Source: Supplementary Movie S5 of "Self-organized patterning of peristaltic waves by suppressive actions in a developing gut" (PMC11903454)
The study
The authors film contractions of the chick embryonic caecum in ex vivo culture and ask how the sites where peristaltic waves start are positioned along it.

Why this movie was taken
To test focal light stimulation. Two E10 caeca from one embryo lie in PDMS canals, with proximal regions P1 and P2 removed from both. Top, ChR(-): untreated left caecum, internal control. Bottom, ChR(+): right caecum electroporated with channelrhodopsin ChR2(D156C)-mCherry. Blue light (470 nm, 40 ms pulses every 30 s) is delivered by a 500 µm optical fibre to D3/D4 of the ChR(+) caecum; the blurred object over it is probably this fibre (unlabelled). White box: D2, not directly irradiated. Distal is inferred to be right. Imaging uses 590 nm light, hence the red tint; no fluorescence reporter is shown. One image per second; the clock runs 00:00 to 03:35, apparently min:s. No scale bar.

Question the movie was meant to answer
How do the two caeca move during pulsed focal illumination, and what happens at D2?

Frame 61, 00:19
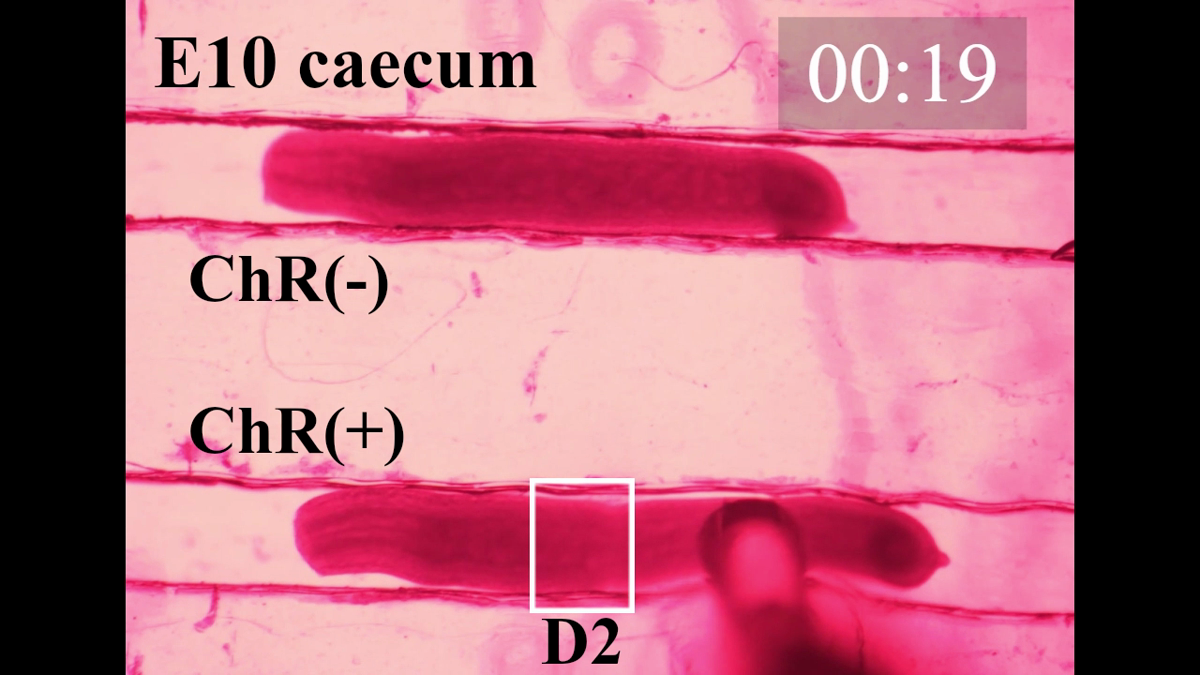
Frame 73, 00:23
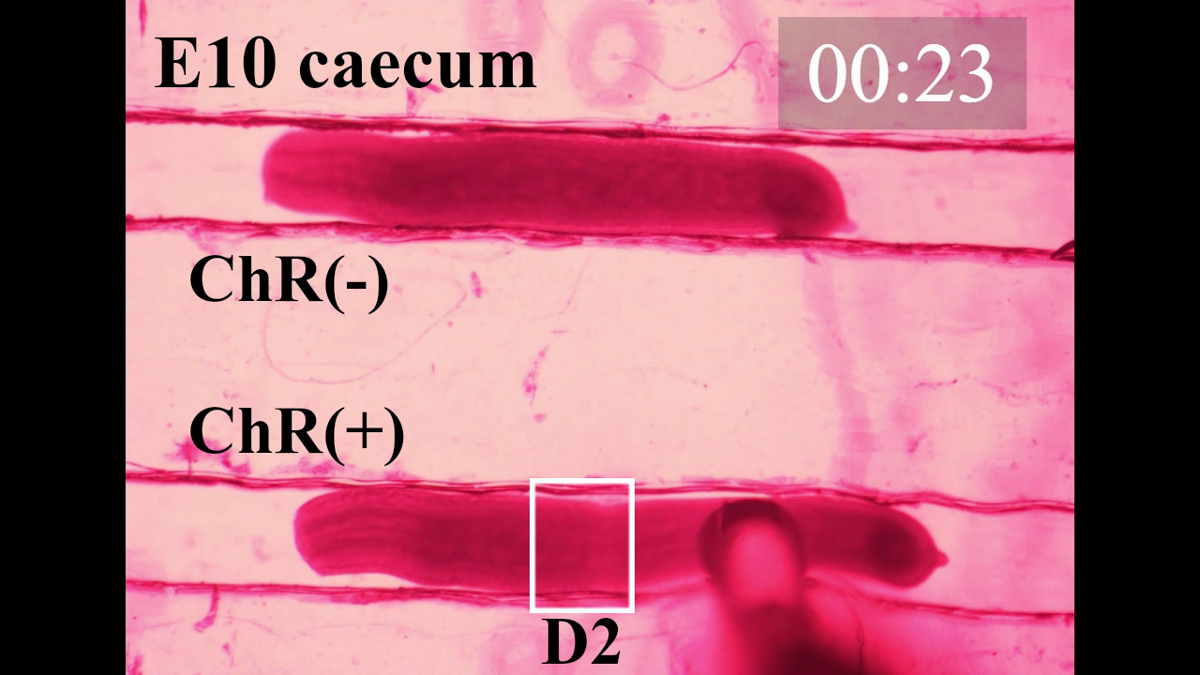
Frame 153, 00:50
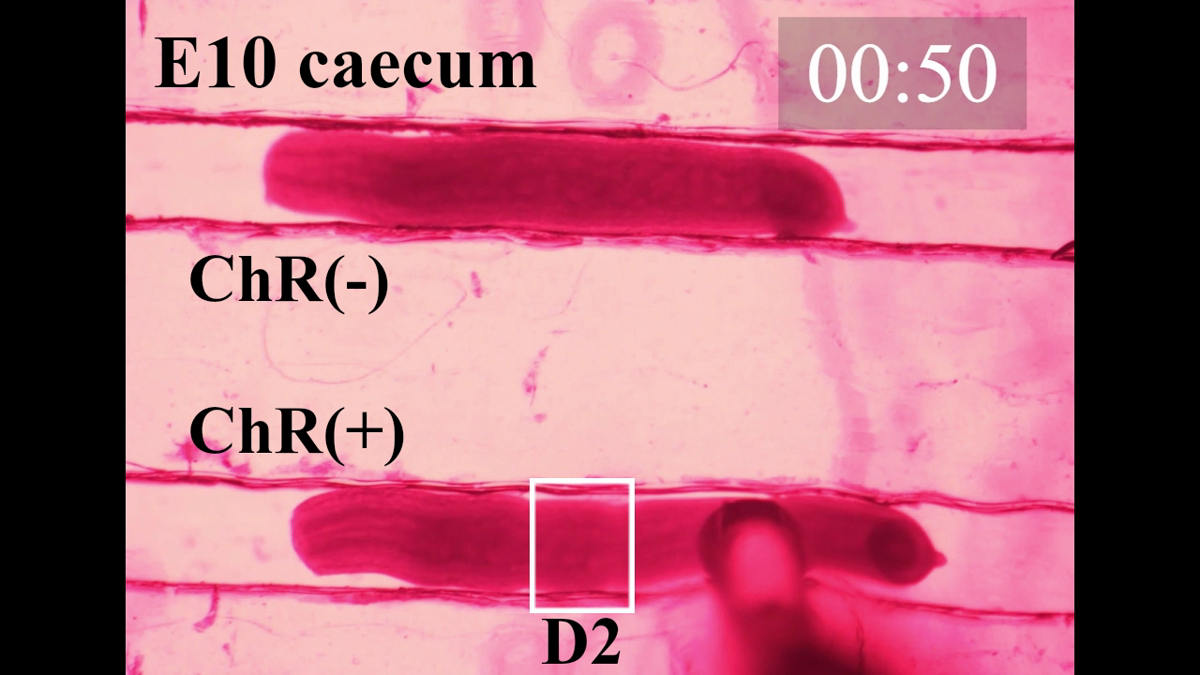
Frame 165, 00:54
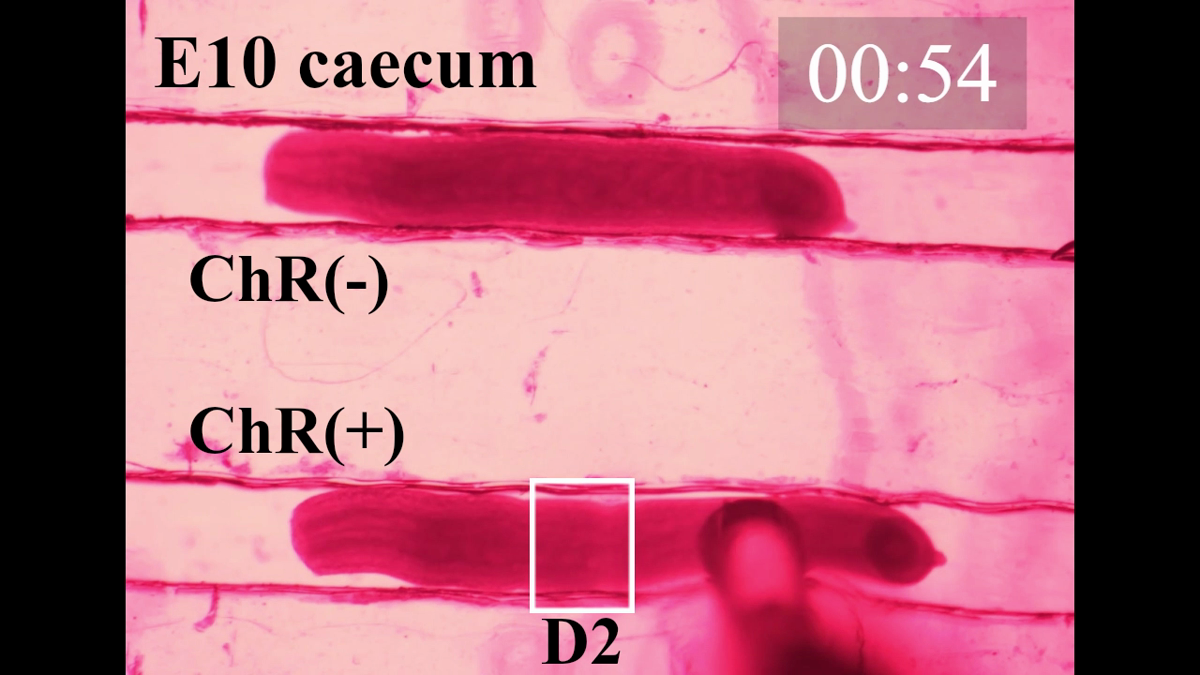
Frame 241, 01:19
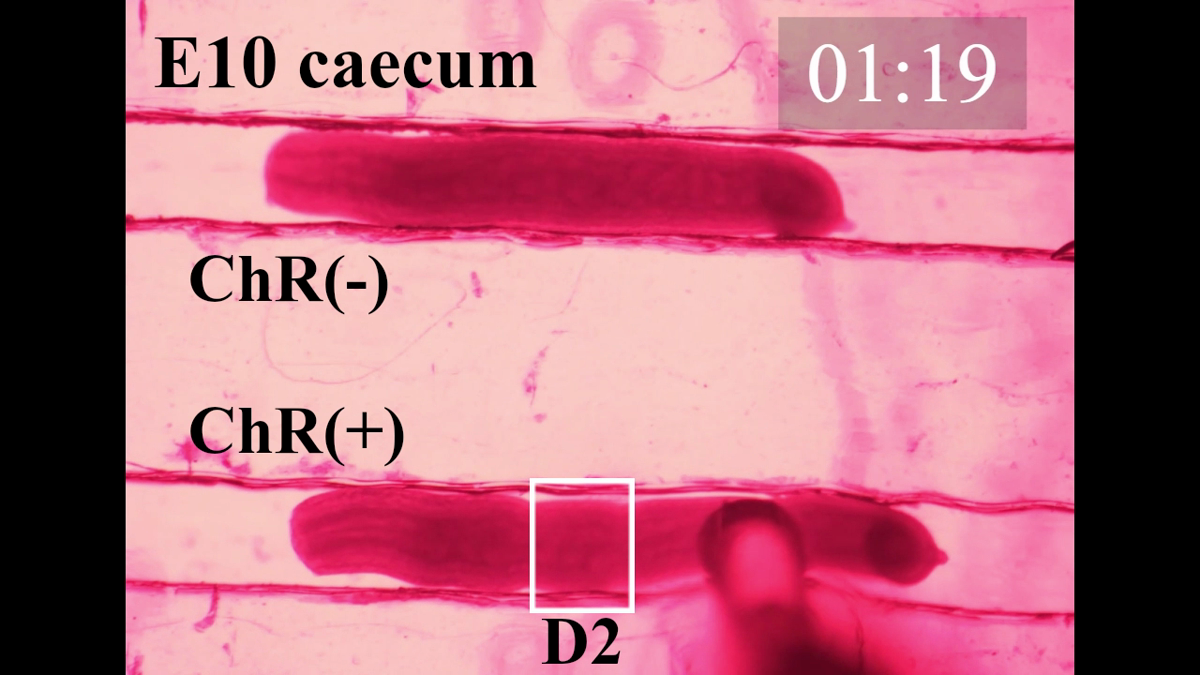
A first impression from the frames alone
The first marked pulse does not shift the phase of a rhythm already running near 30 s. Contractions begin beside the fibre at about 00:04, 00:34, 01:04, 01:34, 02:05, 02:35, 03:06 and 03:34. The first precedes any marked pulse, yet the gap to the second is the same roughly 30 s as later gaps, so the rhythm seems to run straight through the start of marked stimulation. A lag of 13–15 s is also long for a channel that opens quickly and closes slowly, and it takes up about half the cycle. Either an unmarked pulse at about -10 s already paced the tissue, or an intrinsic oscillator with almost the pulse period is at work, perhaps only weakly entrained. Slow recovery of excitability while the channel stays open could also make the lag, with the next beat allowed only when refractoriness ends.

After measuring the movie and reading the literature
Light pacing was probably running before the clip
One light-driven embryonic gut beats about every 30 seconds straight through the first "Blue light" caption, most likely because the clip was cut from a recording in which the pulses were already running, so it cannot show whether a first pulse shifts the gut's own rhythm.

Two tests that the claim needs cannot be run: there is no recording before light and no pulse log, and the pulse period never changes. My search for flashes in the pixels was negative but insensitive.

The first reader's timing is right. Beside the fibre of this one ChR(+) caecum, 8 of 8 contractions start where stated, with a period of 30.1 s, and the gap spanning the first caption matches the others within about 1 s. Captions lead onsets by 13-15 s in 7 of 7.

The inference does not follow. Asking whether a first pulse shifts the phase needs a first pulse, and the clip probably lacks one. In 11 of 11 columns near D2 an earlier wave is already passing, about 31 s ahead of the first filmed beat, so it began near -28 s (inference). Pulses were given every 30 s during filming over three days, and the authors' own kymograph opens with two waves in transit. Ongoing, unmarked pulses are the ordinary reading; I put this at 0.87.

The untreated sibling in the same movie is the best control, and it cuts both ways. It is still for about 95 s, then sends three waves from changing sites. Only 2 of 29 column-intervals fall within 1 s of 30 s, against 24 of 24 in the lit caecum; columns are not independent. Yet its median is 33.8 s, so this tissue can beat near 30 s without channelrhodopsin. Isolated E10 D3/D4 pieces are slower, roughly 100 s. Unlit ChR(+) caeca pass 52-73 waves per hour, but only 2 of 4 lit ones reach the pulse rate; the other two pass about 88. Weak entrainment is therefore unlikely, not excluded. Early ChR(+) waves also fade before the proximal end, so pacing may have begun only shortly before the clip.

The long lag is a loose end. Captions last 3-4 s for a 40 ms pulse and are unevenly spaced. In Fig 4C two bright rows 90 s apart look like captured flashes, with the contraction band 6-7 s later; drawn triangles give about 5-9 s. The movie's comparable gap is about 17 s. The group counted cloacal responses only within 6.5 s. I favour captions placed roughly 10 s early (0.6), but the kymograph seems to be another stretch of time, so a real, variable lag remains possible.

The paper states and plots the 30 s following. Only the undocumented lag is left over. Anyone timing Movie S5 should ask for the pulse log first.

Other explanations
(a) Free-running intrinsic oscillator near 30 s (about 0.05). For: first beat precedes any caption; caption lag drifts 0.24+/-0.08 s per cycle; sibling intervals median 33.8 s. Against: sibling is far less regular and shifts its origin; E10 D3/D4 fragments are slower.
(b) Intrinsic oscillator of similar period, weakly entrained (about 0.07). Same evidence for and against; one pulse period in one clip cannot separate it from forced pacing.
(c) Refractoriness or long D156C opening makes a real lag within paced tissue (0.2-0.4 as the reason for the lag; compatible with the main explanation). Against: the group counted light-induced cloacal contractions only within 6.5 s and Fig 4C shows about 5-9 s. Neither is this exact stretch of tissue and time.
(d) Codec, drift or repeated-frame artefact (<0.01): 215 even clock ticks; signal local and in all three channels.

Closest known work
Nearest: PMC11903454 (source, opened), same experiment; states and plots following of 30 s pulses. Left over: only the caption lag and its mismatch with Fig 4C, a documentation point.
PMC10245550 (opened): same group and channel, E12 hindgut/cloaca at 1-min intervals with a pre-light recording; tissue follows pulses and cloacal responses are counted within 6.5 s. Differs in organ, pulse trains and period.
PMC10933420 (listing only, not opened): pacing to entrain slow waves in pig jejunum. PMC8039938 (listing only, not opened): ChR2 stimulation of mouse gastric smooth muscle.

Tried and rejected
Blue-flash search: negative but insensitive, and its first version was contaminated by caption text. Caption drift as proof of free running: too small against hand-placed captions. "Unpaced tissue is much slower" as decisive: weakened by the sibling's 28-40 s intervals. E12 fragment intervals (medians 37-84 s; CV 0.14-0.55 for P1, D3-D5) are automated and from another stage, so support only regularity, weakly. Video1 brightness peaks include whole-image exposure steps. Video2 and Video4 only viewed. Two searches showed no embryonic-gut phase-response study in the listings.

